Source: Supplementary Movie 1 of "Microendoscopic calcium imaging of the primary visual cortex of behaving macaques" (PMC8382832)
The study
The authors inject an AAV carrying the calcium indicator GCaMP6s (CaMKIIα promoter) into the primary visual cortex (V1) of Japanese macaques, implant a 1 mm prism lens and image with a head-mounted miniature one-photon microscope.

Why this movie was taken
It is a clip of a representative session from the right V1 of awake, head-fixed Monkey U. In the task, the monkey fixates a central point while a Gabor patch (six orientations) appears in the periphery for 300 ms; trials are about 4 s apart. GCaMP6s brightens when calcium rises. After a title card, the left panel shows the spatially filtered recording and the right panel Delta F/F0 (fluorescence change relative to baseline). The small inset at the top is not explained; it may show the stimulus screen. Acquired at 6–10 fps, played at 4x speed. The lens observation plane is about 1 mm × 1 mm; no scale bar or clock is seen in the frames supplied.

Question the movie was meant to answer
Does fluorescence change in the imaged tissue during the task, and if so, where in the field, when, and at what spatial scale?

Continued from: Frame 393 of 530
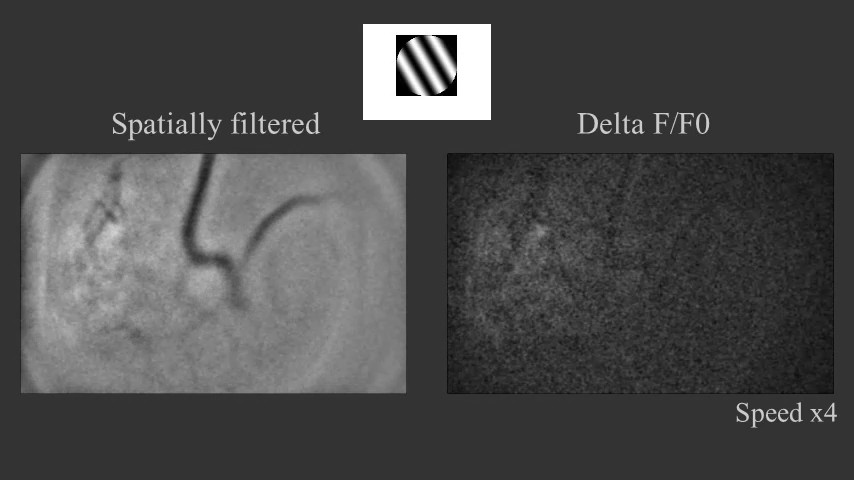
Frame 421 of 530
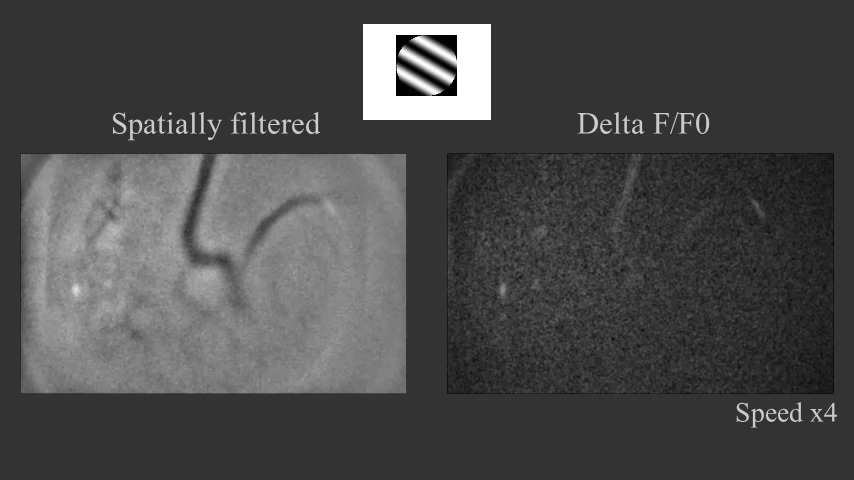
The excitatory neurons near the compact site do not build a larger response to the steep oblique grating. The compact site holds near its peak for about half a second and then falls, while the halo is mostly gone within about 0.7 seconds and the vessel streak is back. Some of that halo was left over from the burst before the grating, so the evoked part is small. The compact site then brightens again with diffuse neighbours roughly 2.7 seconds after the grating began, before fading, probably spontaneous activity.

A separate cell-sized spot, about 180 micrometres away, flashes during the blank, fades, then becomes the sharpest signal so far as a shallow oblique grating, tilted like the first of the clip, is shown. It also stands out in the filtered recording, so a single bright neuron or tight cluster firing is likely. This second rise starts about a quarter of a second after onset, so visual drive is possible. The same tilt did not start it twice before, however, and it has flashed in several blanks, so coincidence is at least as likely. The compact site does not respond. A short bright streak at the end of the vessel branch could be a labelled process or a shifted vessel edge.

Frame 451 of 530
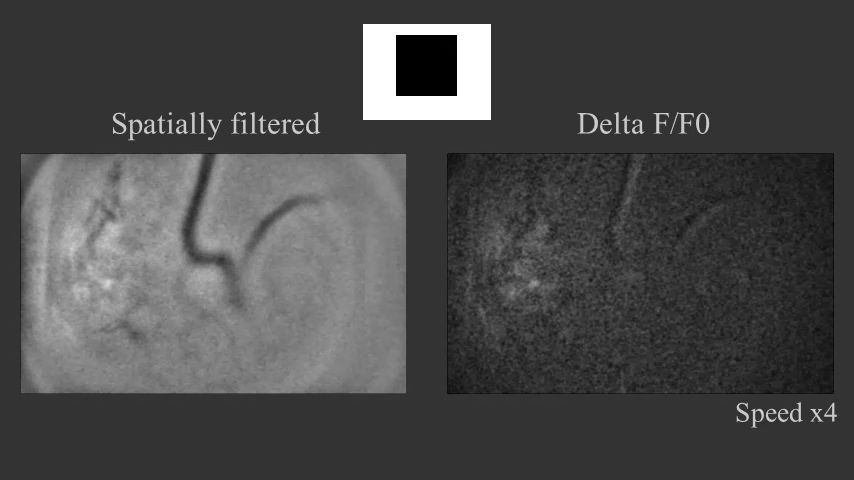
The excitatory neurons give almost no field-wide response to the shallow oblique grating, then a group of them becomes active around the next, horizontal one. The cell-sized spot peaks about 0.6 seconds after that oblique grating began and fades over two to three seconds, a gradual fall that suits GCaMP6s calcium clearing after a bout of firing. The compact site does not rise at all. The two earlier gratings of this tilt drove it weakly or modestly, while its mirror image drove it strongly, so this may be a less preferred orientation, though three trials cannot show that.

A diffuse glow appears in the mottled tissue about half a second before the horizontal grating, levels off while it is on, and jumps to a stronger level just after it has gone, 0.6 to 0.8 seconds from onset. Several spots now stand out in a patch a few hundred micrometres wide, brightest between the compact site and the earlier curved patch, while tissue beyond the trunk stays dim. The late jump has the timing of a visual response, added to activity already under way. The compact site, which responded clearly to horizontal stripes twice before, takes little part. A sideways shift of about a micrometre accompanies the glow and is too small to create it.

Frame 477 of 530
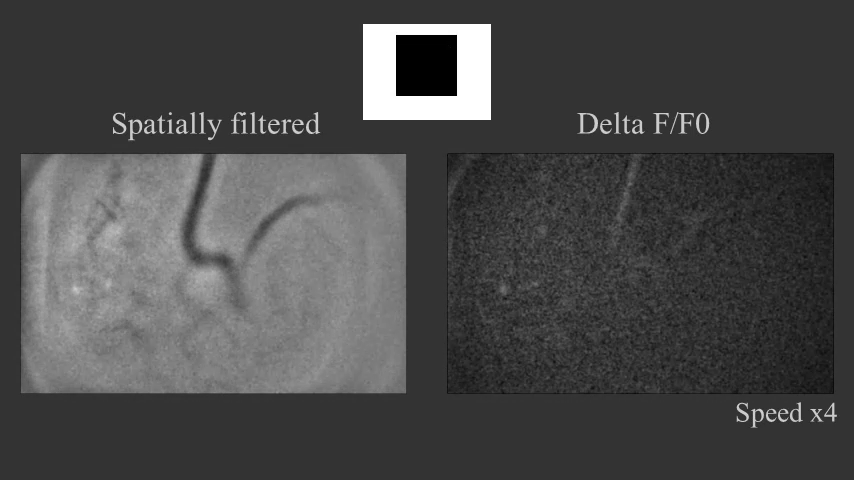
The labelled excitatory neurons reach their peak slightly later than my last note implied, then fall back in stages to near baseline over roughly four seconds. The patch first gains brightness and more distinct spots, about a second or more after the horizontal grating appeared. That is late for a brief visual burst, so continued or spontaneous firing probably adds to any evoked response. Even the compact site peaks only now, weakly, about 1.5 seconds from onset.

The diffuse glow then fades over about 1.5 seconds, leaving one brightest spot, about 130 micrometres from the compact site, that needs more than a second to halve. This gradual, uneven decay contrasts with the quicker falls after earlier gratings and suits firing that tapers off cell by cell, followed by GCaMP6s calcium clearing. The vessel streak strengthens and the mottled tissue loses contrast as the tissue dims.

As the patch fades, a separate spot about 80 micrometres from its brightest point appears, weakens and stands out again. It is probably the cell-sized site that flashed in earlier blanks, since it matches the same bright point in the filtered recording. No grating is shown at this time, so spontaneous firing is likely.

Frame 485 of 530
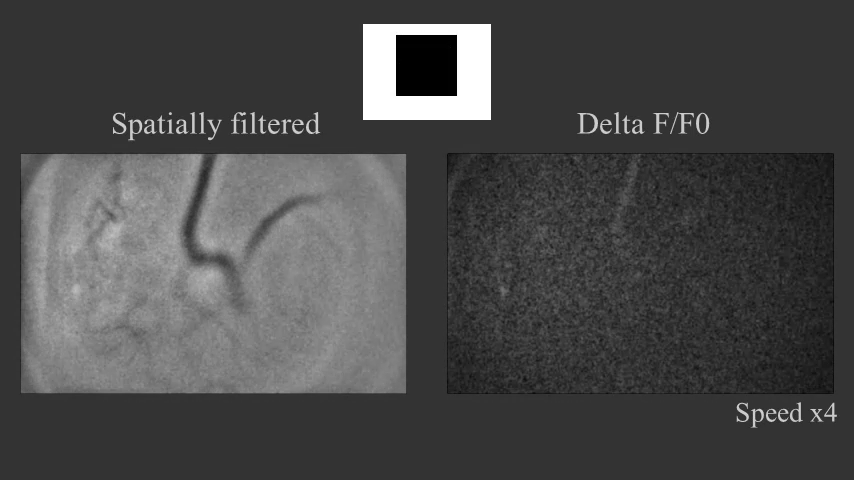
The labelled excitatory neurons stay close to baseline as another grating of roughly 30 degrees comes and goes. About 0.75 seconds after onset, the compact site shows only a faint flicker, hardly clearer than before the stimulus, and no halo develops. Both earlier gratings with exactly this tilt had evoked clear responses by this delay. A later GCaMP6s rise remains possible, but the same stimulus can clearly evoke strong or negligible signals, so orientation alone does not set the response.

The vessel streak persists and the lens-margin arc stays faint, as expected when the labelled tissue does not brighten around them. A cortex in a less responsive state, adaptation to repeated gratings or a shifted gaze could explain the quiet trial. In macaque V1, repeating a stimulus is known to lower firing rates (PMC8674536), but the loss here looks much larger than the modest reductions reported.

The separate cell-sized spot remains faintly visible from the blank through the grating and afterward, so its signal probably reflects residual calcium or ongoing firing and not this stimulus.

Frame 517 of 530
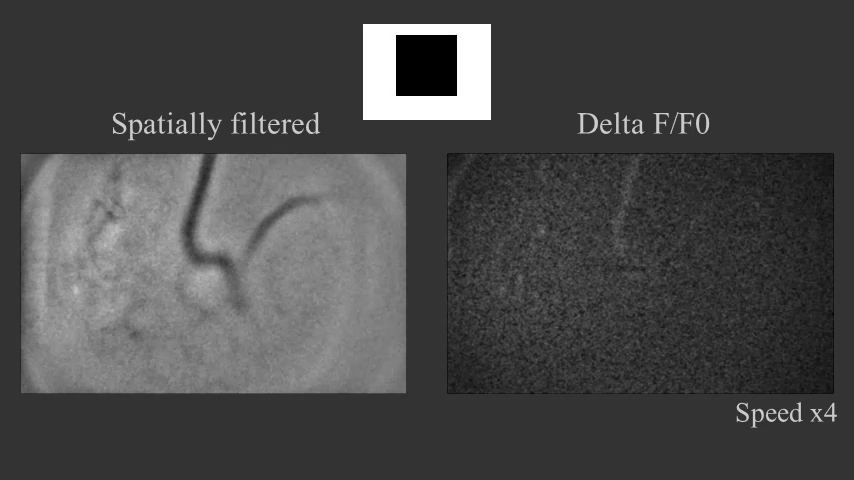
The labelled excitatory neurons produce no delayed, field-wide response to the roughly 30-degree grating, so the last trial was weak and its calcium rise was not simply late. Over the next four seconds or so, activity is confined to a few sites. The compact site shows only faint flickers near its lowest level of the clip.

The separate cell-sized spot dips, flashes about 1.5 seconds in, and fades over roughly two to three seconds. That slow decay suits GCaMP6s calcium clearing after spontaneous firing, since no grating is shown.

A third patch, a few tens of micrometres wide and about 150 micrometres from that spot, appears, weakens, returns and vanishes within about a second. Each appearance lasts half a second or less, short for a GCaMP6s transient, so noise or a slight tissue shift explains it at least as well as spiking; a small cell cluster with little calcium remains possible. The vessel streak meanwhile stays strong and spreads around the trunk's bend, in keeping with dim, inactive tissue around it.

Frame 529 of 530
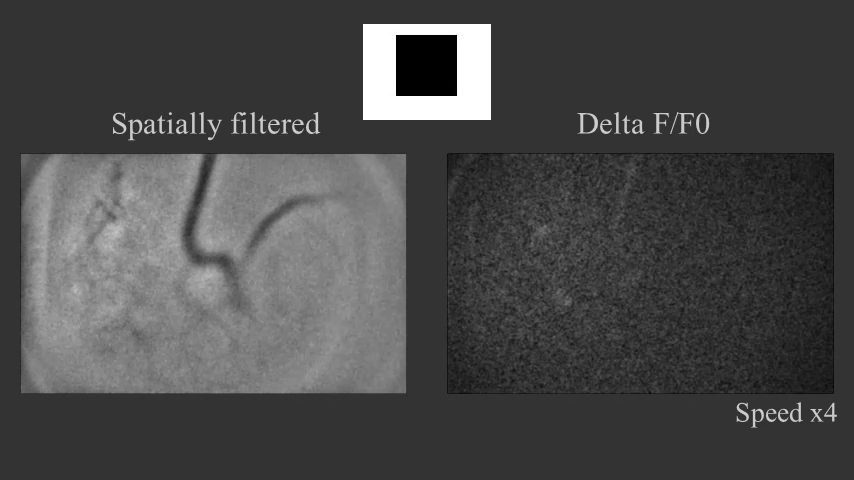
The labelled excitatory neurons probably close the clip with a weak, local response to a steep oblique grating. The compact site is near its low baseline at onset and barely distinct while the grating is on. It then creeps up to a small patch about 1.1 seconds after onset that is still visible at the end. This lag is longer than in earlier trials and the rise is only a little above the grain, so visual drive is likely but not certain.

Another spot, about 120 micrometres from the compact site, starts brightening two to three frames before the grating and peaks while it is on, so that activity is probably spontaneous. A further spot, roughly 180 micrometres from the compact site, emerges only in the last two frames. It lies where a patch flickered in the previous blank and is not the cell-sized site. It may be a cell or cluster, but the clip ends before its time course can show that.

The vessel streak fades a little during the grating and does not fully return. No broad halo forms, unlike in earlier steep-oblique trials with this tilt, so the population response has become much smaller. Orientation tuning needs many averaged trials.

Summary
In macaque V1, thalamic input makes excitatory neurons fire when a stimulus suits their receptive fields. Calcium enters and GCaMP6s brightens, lagging the spikes. Frame 1 is a title card; about a minute of cortex follows, with 16 gratings cycling through six orientations, if trials are 4 s apart. The first, a shallow oblique (frame 35), evokes almost nothing. The next nine gratings (onsets at frames 71 to 324) each raise one compact site, starting about 0.3 s after onset and peaking around 0.6 to 0.9 s, usually with a halo several hundred micrometres wide. Site and halo fade together, often halving in about 0.5 s.

From about frame 357 the responses shrink. Vertical and 30-degree gratings that had evoked strong signals evoke little (frames 363, 485), and the final steep oblique drives only a weak local rise (frame 529). Throughout, other groups become active without a grating: a curved patch (frames 255, 379), and a cell-sized site that switches on in several blanks (frames 130, 232, 498).

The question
Yes, fluorescence changes during the task. Where: mostly in the mottled tissue on one side of the vessel trunk, plus a patch in the crook of its bend. The display holds average brightness nearly constant, so a uniform field-wide rise would be hidden. When: the compact site and halo follow grating onsets far more closely than chance timing would give, although some rises begin before onset (frame 290) or come in blanks. Scale: spots tens of micrometres wide (frames 232, 421) and halos or patches of several hundred micrometres (frames 139, 169, 255, 301). The clip supports visual drive of one population alongside independent local activity, but two or three trials per orientation cannot establish tuning.

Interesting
1. The vessels darken when the halo rises and pale when it falls (frames 169, 301 against 69, 190). The trunk changes symmetrically in the evoked trials, without a matching shift or widening, so labelled tissue brightening around unlabelled blood explains this better than movement or refocusing; true sideways shifts of 1 to 2 micrometres occur in some blanks instead (frames 259, 379). Fairly confident, though blood absorption could add a little. Test with a calcium-insensitive fluorophore or isosbestic excitation.

2. Responses decline late in the clip for every orientation repeated (vertical: frames 169, 363; 30 degrees: frames 113, 301, 485). Adaptation, attention, gaze or focus drift could explain it. Repeating a stimulus lowers firing in macaque V1 (PMC8674536), but probably too little to account for this alone. Low to moderate confidence. Test with randomised trials, eye and pupil tracking, and rest periods.

3. A cell-sized site switches on and fades over seconds largely independently of the compact site and of grating times, and matches a bright point in the filtered recording (frames 130, 232, 421, 498). It may be one neuron firing spontaneously or around eye movements. Moderately sure it is calcium. Test by aligning its trace to gaze, and with two-photon imaging.

